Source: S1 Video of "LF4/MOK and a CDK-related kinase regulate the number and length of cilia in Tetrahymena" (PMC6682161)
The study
The authors ask how protein kinases control the length and number of cilia in the ciliate Tetrahymena thermophila, a single cell carrying hundreds of cilia (oral cilia, and locomotory cilia arranged in lengthwise rows). They study LF4A, a kinase of the LF4/MOK group, and its relation to intraflagellar transport (IFT), the motor-driven movement of protein trains between the base and tip of a cilium.

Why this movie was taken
To observe LF4A in a living cell at near-native levels. GFP was added to the C-terminus of LF4A at its own gene, so the native promoter drives expression; the cell is otherwise not described as mutant or treated. One grey-scale channel shows LF4A-GFP (brighter means more signal), filmed by total internal reflection fluorescence microscopy (TIRFM), which images a thin layer next to the coverslip. Single panel. Two red outlines added by the authors mark individual cilia chosen as examples. Playback is stated as 3 times real time; no clock or scale bar is visible in the frames supplied.

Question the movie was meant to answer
Where is LF4A-GFP in the living cell, and how do its particles behave over time within cilia?

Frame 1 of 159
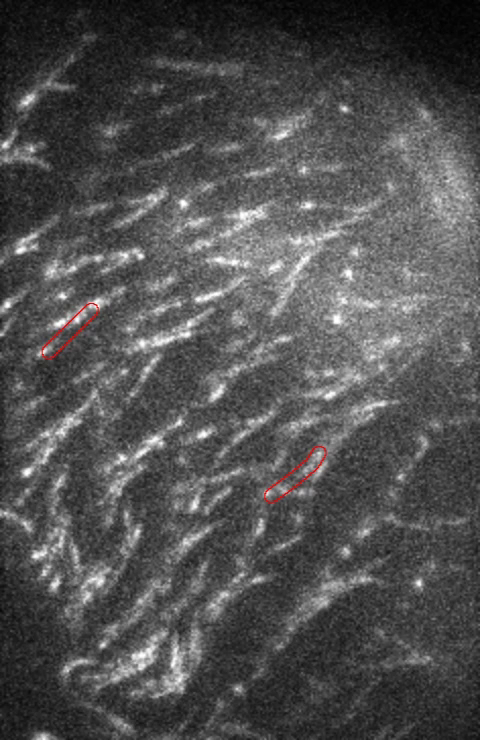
Tetrahymena is a single cell that swims and feeds with hundreds of cilia, each a microtubule axoneme sheathed in membrane and growing from a basal body in the cortex. IFT trains, carried by kinesin-2 toward the tip and by dynein back to the base, bring in axonemal precursors such as tubulin, and length settles where assembly balances loss. In Chlamydomonas, losing the related kinase LF4 makes flagella overly long, so kinases of this group probably help restrain growth. Here LF4A-GFP, driven by its own promoter, can show whether the kinase rides IFT trains, diffuses, or stays anchored to the axoneme.

At this moment LF4A is already inside many cilia, which lie against the coverslip within the thin TIRF layer as roughly parallel streaks, as expected for shafts arising from lengthwise rows. The kinase occupies much of each visible shaft but unevenly, with brighter puncta separated by dimmer stretches, so it is probably clustered into particles. A diffuse haze to one side is likely cell-body cytoplasm or autofluorescence close to the glass, and isolated dots could be basal bodies or cilia seen end-on. The crowded, bent cilia in the close-up overlap too much to separate individual shafts. A single frame cannot tell moving particles from stationary ones; the two outlined cilia offer places to follow them.

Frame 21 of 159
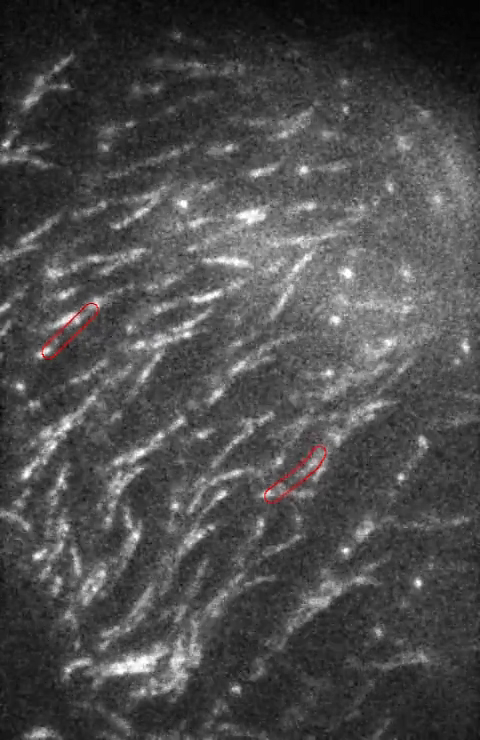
LF4A stays inside the cilia over this interval, and the cell is still enough for most shafts to be recognised again in the same place. The ciliary pool is steady, either because much of the kinase is held on the axoneme or because entry and exit balance. Most of the clusters along the shafts are stationary. In the outlined cilium nearer the cell's left edge, a dim patch may slide from the middle toward the lower end between about frames 14 and 22, but it is too brief and faint to be sure of. In other work, anterograde IFT runs at about 2.2 µm/s in Chlamydomonas (PMC7652414) and a full-length Tetrahymena cilium is about 6 µm (PMC8041816), so a train needs only seconds to cross.

Several isolated dots keep their positions, which fits anchored sites such as basal bodies or cilium bases better than freely diffusing particles. Late in the interval many of them begin to brighten together while the shafts do not, so the cell probably settled slightly closer to the glass rather than loading LF4A at each site. The crowded cilia near the cell's lower margin draw into a more compact bright band, probably by bending. The haze at the cell's edge fades by about a tenth, perhaps through bleaching or the same change in contact.

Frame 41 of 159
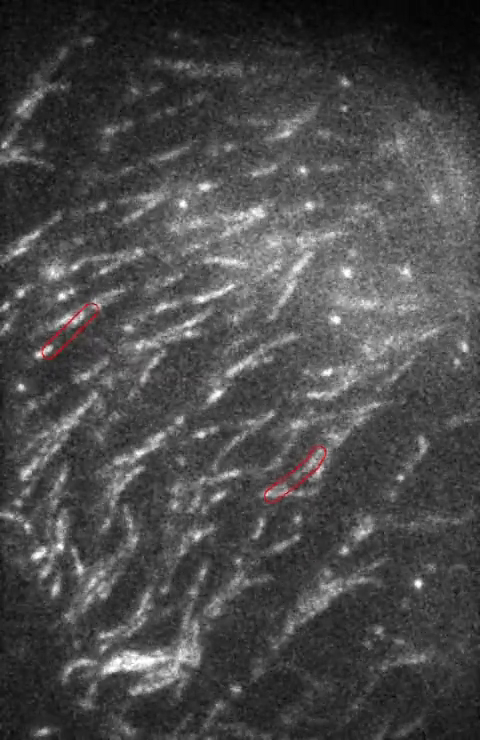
LF4A stays in the cilia with no net gain or loss I can detect, and most shafts lie where they did before. Tetrahymena locomotory cilia normally beat many times per second, so shafts that hold their place are probably stalled against the glass. That makes position along a shaft meaningful for tracking the kinase. The outlined cilium nearer the left edge of the cell keeps a bright spot at its lower end throughout, and a cilium near the middle of the cell keeps a still brighter one at its own lower end. Both fit LF4A held at one site, though repeated exchange there would look the same. I can follow no directed run in the outlined cilia here.

Most isolated dots persist, and many are brightest early in this interval, when the crowded lower cilia are also brightest. A change shared by so many sites is more likely a small shift in contact with the glass than LF4A arriving everywhere at once. Toward the right margin, two bright beads stay fixed while a fainter third develops between them along the same curve. These are probably clusters on one cilium rather than basal bodies, so the dots are a mixed population.

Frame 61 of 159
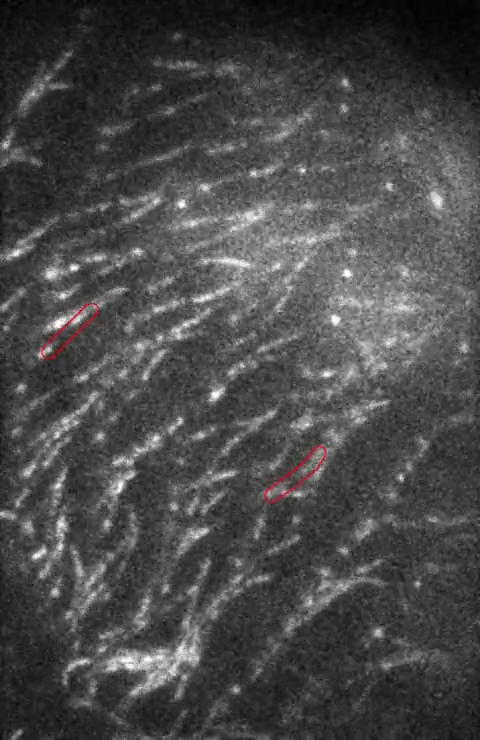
LF4A keeps its ciliary pool in place, and the cilium near the middle of the cell gives the clearest case of retention. Its lower-end spot stays bright and fixed throughout, while a second, fainter cluster partway along the same shaft dims. That fits a kinase cluster held on the axoneme or at the ciliary base; a moving IFT train should have left, though continual replacement could also explain it. The lower-end spot of the outlined cilium nearer the left edge is equally steady.

The isolated dots do not behave alike. One near the lower right loses about two-fifths of its signal by about frame 55. One in the haze near the cell's edge nearly doubles, and another below the left outlined cilium emerges from a faint site and then holds its place. Sites that rise and fall independently cannot all be explained by bleaching; local gain or loss of LF4A, or movement of single cilia relative to the glass, could contribute. No directed run is clear within this interval.

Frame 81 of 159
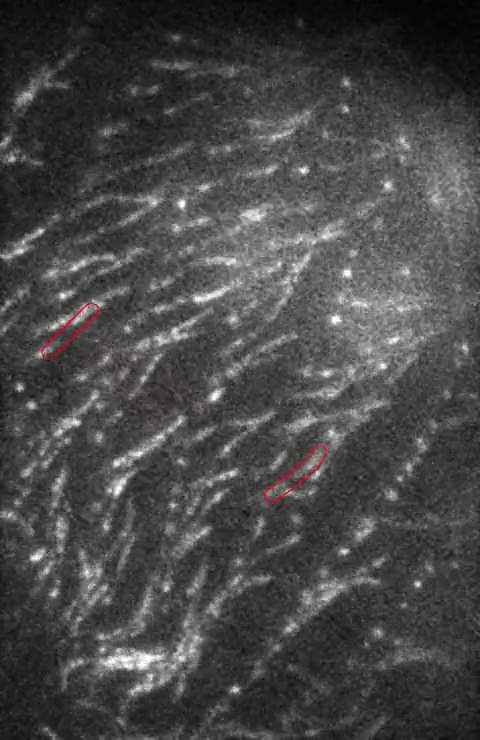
LF4A now moves along a cilium as well as sitting in fixed clusters. In the outlined cilium nearer the middle of the cell, a particle leaves the lower third at about frame 62 and climbs steadily toward the upper end, covering about a quarter of the shaft in ten frames before it is lost in the brighter upper segment. A steady one-way advance along a shaft that is not itself moving fits LF4A carried on an IFT train better than diffusion. At that pace a whole cilium would take about 35 to 40 frames to cross. The ends cannot be assigned, so I cannot say whether the run is toward the tip.

The mid-cell cilium keeps its bright lower-end spot with little change, and so does the left outlined cilium, so these clusters outlast a run of this kind and are probably held in place.

At the hazy cell edge, the dot that had brightened peaks near frame 65 and then fades by more than half, while the two dots nearer the middle of the cell persist. On the beaded shaft toward the right margin, the middle bead flares between about frames 70 and 85 without moving. Such different histories on one cell argue against bleaching as the sole cause.

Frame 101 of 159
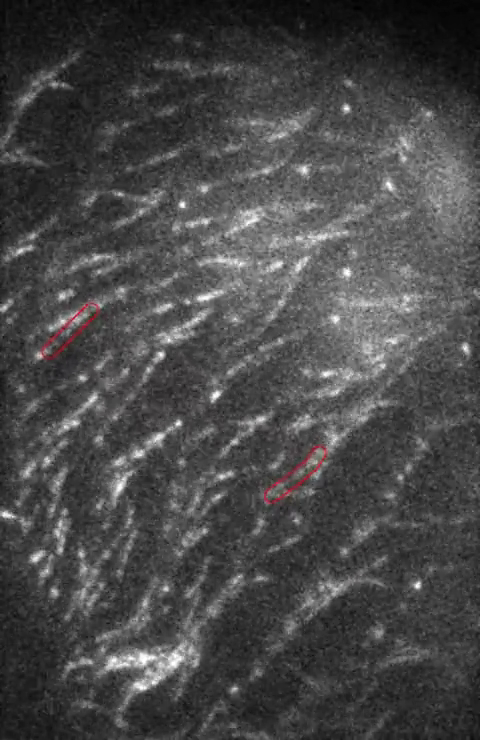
LF4A makes a second directed run, this time in the outlined cilium nearer the left edge of the cell. A punctum that had been resting about a fifth of the way up the shaft sets off at about frame 88 and climbs smoothly, covering roughly a fifth of the shaft by the end of the interval and nearing the bright upper segment. It travels somewhat more slowly than the run in the other outlined cilium. A pause followed by steady movement suggests that at least some stationary LF4A clusters can join transport, perhaps by loading onto an IFT train, although a train passing the resting site would look similar.

The fixed clusters remain alongside it. The lower-end spots of the mid-cell cilium and of the left outlined cilium both keep their position and brightness, so transported and retained LF4A coexist in a single cilium.

Two other shafts show spots at their upper ends, but these had been present earlier and only flicker, so they are not evidence of accumulation. One isolated dot near the hazy region fades while others close by persist, again favouring local differences over bleaching alone. The crowded cilia at the lower margin separate a little into two strands, most simply by bending or sliding past one another.

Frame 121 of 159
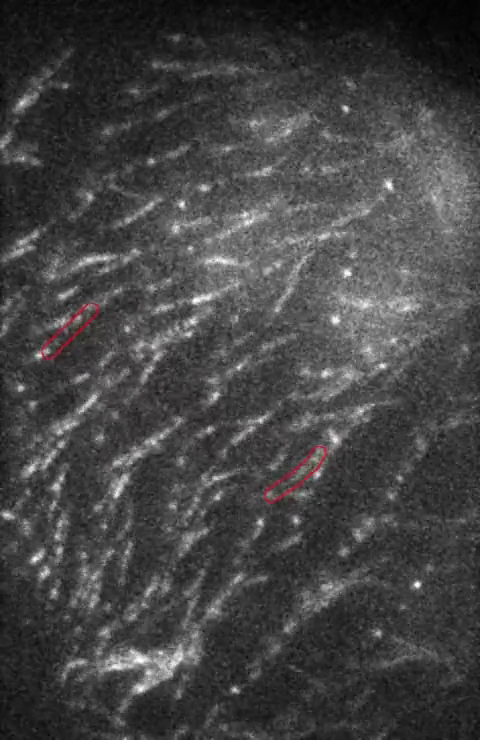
LF4A runs become more frequent. The punctum in the left outlined cilium merges into the bright upper segment at about frame 104. In the other outlined cilium a new particle starts near the lower end at about frame 108 and climbs at a constant pace, reaching past the middle by the end of the interval. A shaft higher up near the left side of the cell carries a particle the same way, and one nearer the centre feeds a bright patch from its lower part into a long-lived bright segment. Constant-speed movement in one direction along several stationary cilia is what motor-driven IFT would produce, so part of the LF4A pool probably rides trains.

The mid-cell cilium's lower-end spot stays in place, varying by about a fifth, and the left outlined cilium keeps its own. These clusters remain parked while particles move in the same cell.

One isolated dot above the haze loses more than half its signal within about two frames near frame 108 and does not return. So abrupt a loss is unlike bleaching of a large cluster; LF4A may have been released, or that cilium may have left the glass. A dot beside the haze and one above mid-cell dip together near frame 112 and both recover, so a shared change in contact is likelier there than exchange of LF4A.

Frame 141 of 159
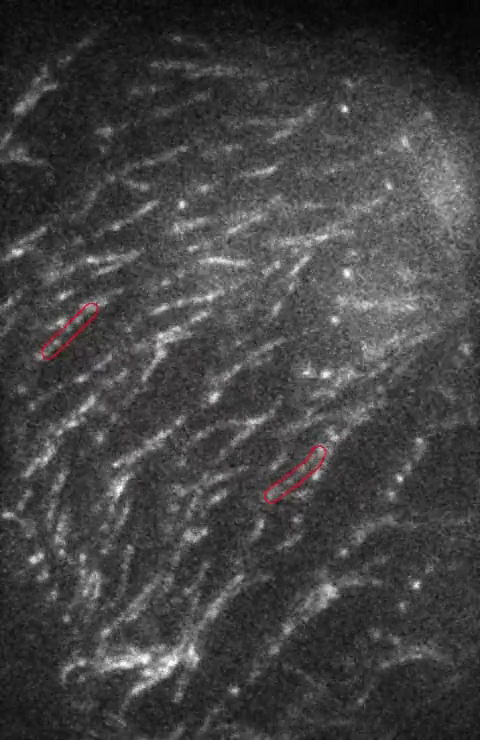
LF4A travels in both directions along the cilia in this interval. In the outlined cilium nearer the middle of the cell, the climbing particle nears the upper end at about frame 136, having crossed about three-quarters of the outlined shaft in 28 frames without turning back. In the mid-cell cilium a particle goes the other way, moving from the middle of the shaft down toward the bright lower-end spot until about frame 140, over about a quarter of the shaft. If these neighbouring cilia lie with the same orientation, as their parallel array suggests, the opposite runs would be kinesin-driven and dynein-driven IFT; without a base marker I cannot say which is which. The shaft high on the left side carries another upward particle.

The mid-cell cilium's lower-end spot is undiminished, so it is a stable site beside the moving traffic. The left outlined cilium's lower-end spot declines from about frame 123 and settles roughly a third dimmer, through partial loss of LF4A, bleaching or tilt.

Further toward the upper half of the cell, one shaft holds its bright segment until about frame 132 and then carries a more even signal. That segment had been fed by a moving patch, so the cluster may have dispersed or moved on, but I cannot follow a particle out of it.

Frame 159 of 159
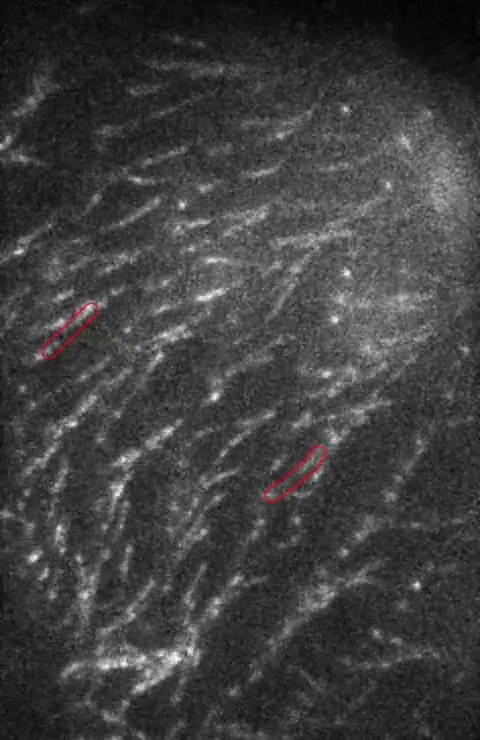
LF4A ends the movie still spread through the cilia, with transport continuing beside fixed clusters. One shaft in the upper half of the cell, whose bright segment had faded, receives a new particle that climbs steadily from its lower part into that same region. The shaft high on the left side carries a further upward run at a similar pace. Repeated runs toward one end suggest regular delivery or removal by IFT, with the segment perhaps a place where LF4A pauses.

The mid-cell cilium's lower-end spot is still bright and in place at the end, which favours a long-lived binding site, perhaps with turnover. The left outlined cilium's lower-end spot remains visible but stays about a third dimmer than early in the movie.

Two isolated dots beside the haze persist, and a third spot appears only briefly between them, on a cilium that crosses there. The dot above the haze that was lost abruptly does not come back. The crowded cilia at the lower margin stay as a branched bundle.

Overall, the cell holds a broad ciliary LF4A pool whose signal dims by about a quarter, mostly in the second half and probably by bleaching. Most clusters are stationary, and a minority of particles make directed runs that fit IFT.

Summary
Tetrahymena builds each cilium by IFT, in which motors carry axonemal precursors to the tip and return components to the base. Length settles where assembly balances loss. In Chlamydomonas, loss of LF4 makes flagella too long, so LF4A may restrain growth here; this movie shows its location and movement, not its activity. Times are in frames, as no clock is shown.

At frame 1, LF4A already occupies many cilia as uneven, punctate streaks. Most shafts can be recognised until frame 159, probably because the cilia are stalled against the glass. The ciliary signal holds steady for the first half and then dims, by about a quarter in all, probably through bleaching. Most clusters stay where they are; the mid-cell cilium's lower-end spot is bright in place from start to finish. Against this background single particles run along shafts: in the outlined cilium nearer mid-cell at about frames 62 to 72 and 108 to 136, in the left outlined cilium at about 88 to 105, and in the mid-cell cilium, in the opposite direction, at about 116 to 140. Other shafts carry runs after frame 100. The crowded cilia at the cell's lower margin draw together by about frame 31 and later separate into a branched bundle that persists.

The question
The movie answers both parts. Location is clear: LF4A is in cilia along much of their length, as particles and dimmer stretches, in every frame. Isolated dots could be basal bodies, ciliary ends or cortical sites, and the haze cannot be assigned confidently to cytoplasm. For behaviour, most particles are stationary, which fits LF4A held on the axoneme or at the base. A minority move steadily in one direction; the clearest crosses about three-quarters of an outlined shaft in 28 frames. This fits transport on IFT trains. The study's GFP-DYF1 movie shows an IFT protein making similar steady runs in both directions with long pauses, and in mouse cells the related kinases ICK and MOK move at IFT speed (PMC4171540). LF4A was not imaged with an IFT protein, so carriage by trains is inferred. Speeds in µm/s need the missing scale, and diffusion of dim or single molecules is not excluded.

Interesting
First, moving and parked LF4A share a cilium. In the left outlined cilium a resting punctum sets off upward while the lower-end spot stays put, and in the mid-cell cilium a particle travels toward the fixed lower-end spot. LF4A may unload from trains, dock and reload. Confidence is good for the movement, low for reloading. Two-colour imaging with a tagged IFT protein would test it.

Second, isolated dots differ in lifetime: two near the haze persist from frame 1 to 159, one below the left outlined cilium emerges around frames 40 to 60 and stays, and one above the haze drops by more than half within about two frames near frame 108 and does not return. LF4A may dock stably at some sites and leave others abruptly, or single cilia may lift off the glass. Confidence is good for the lifetimes, low for the cause. Co-imaging a basal body marker, such as centrin, would help.

Third, a shaft near the right margin carries beads at fixed positions: two remain throughout while a third between them flares around frame 77. Beads could be preferred docking sites or long-paused trains. Confidence is good that they are stationary, low for their identity. Blocking IFT with a conditional kinesin-2 mutant would show whether beads persist without trains.

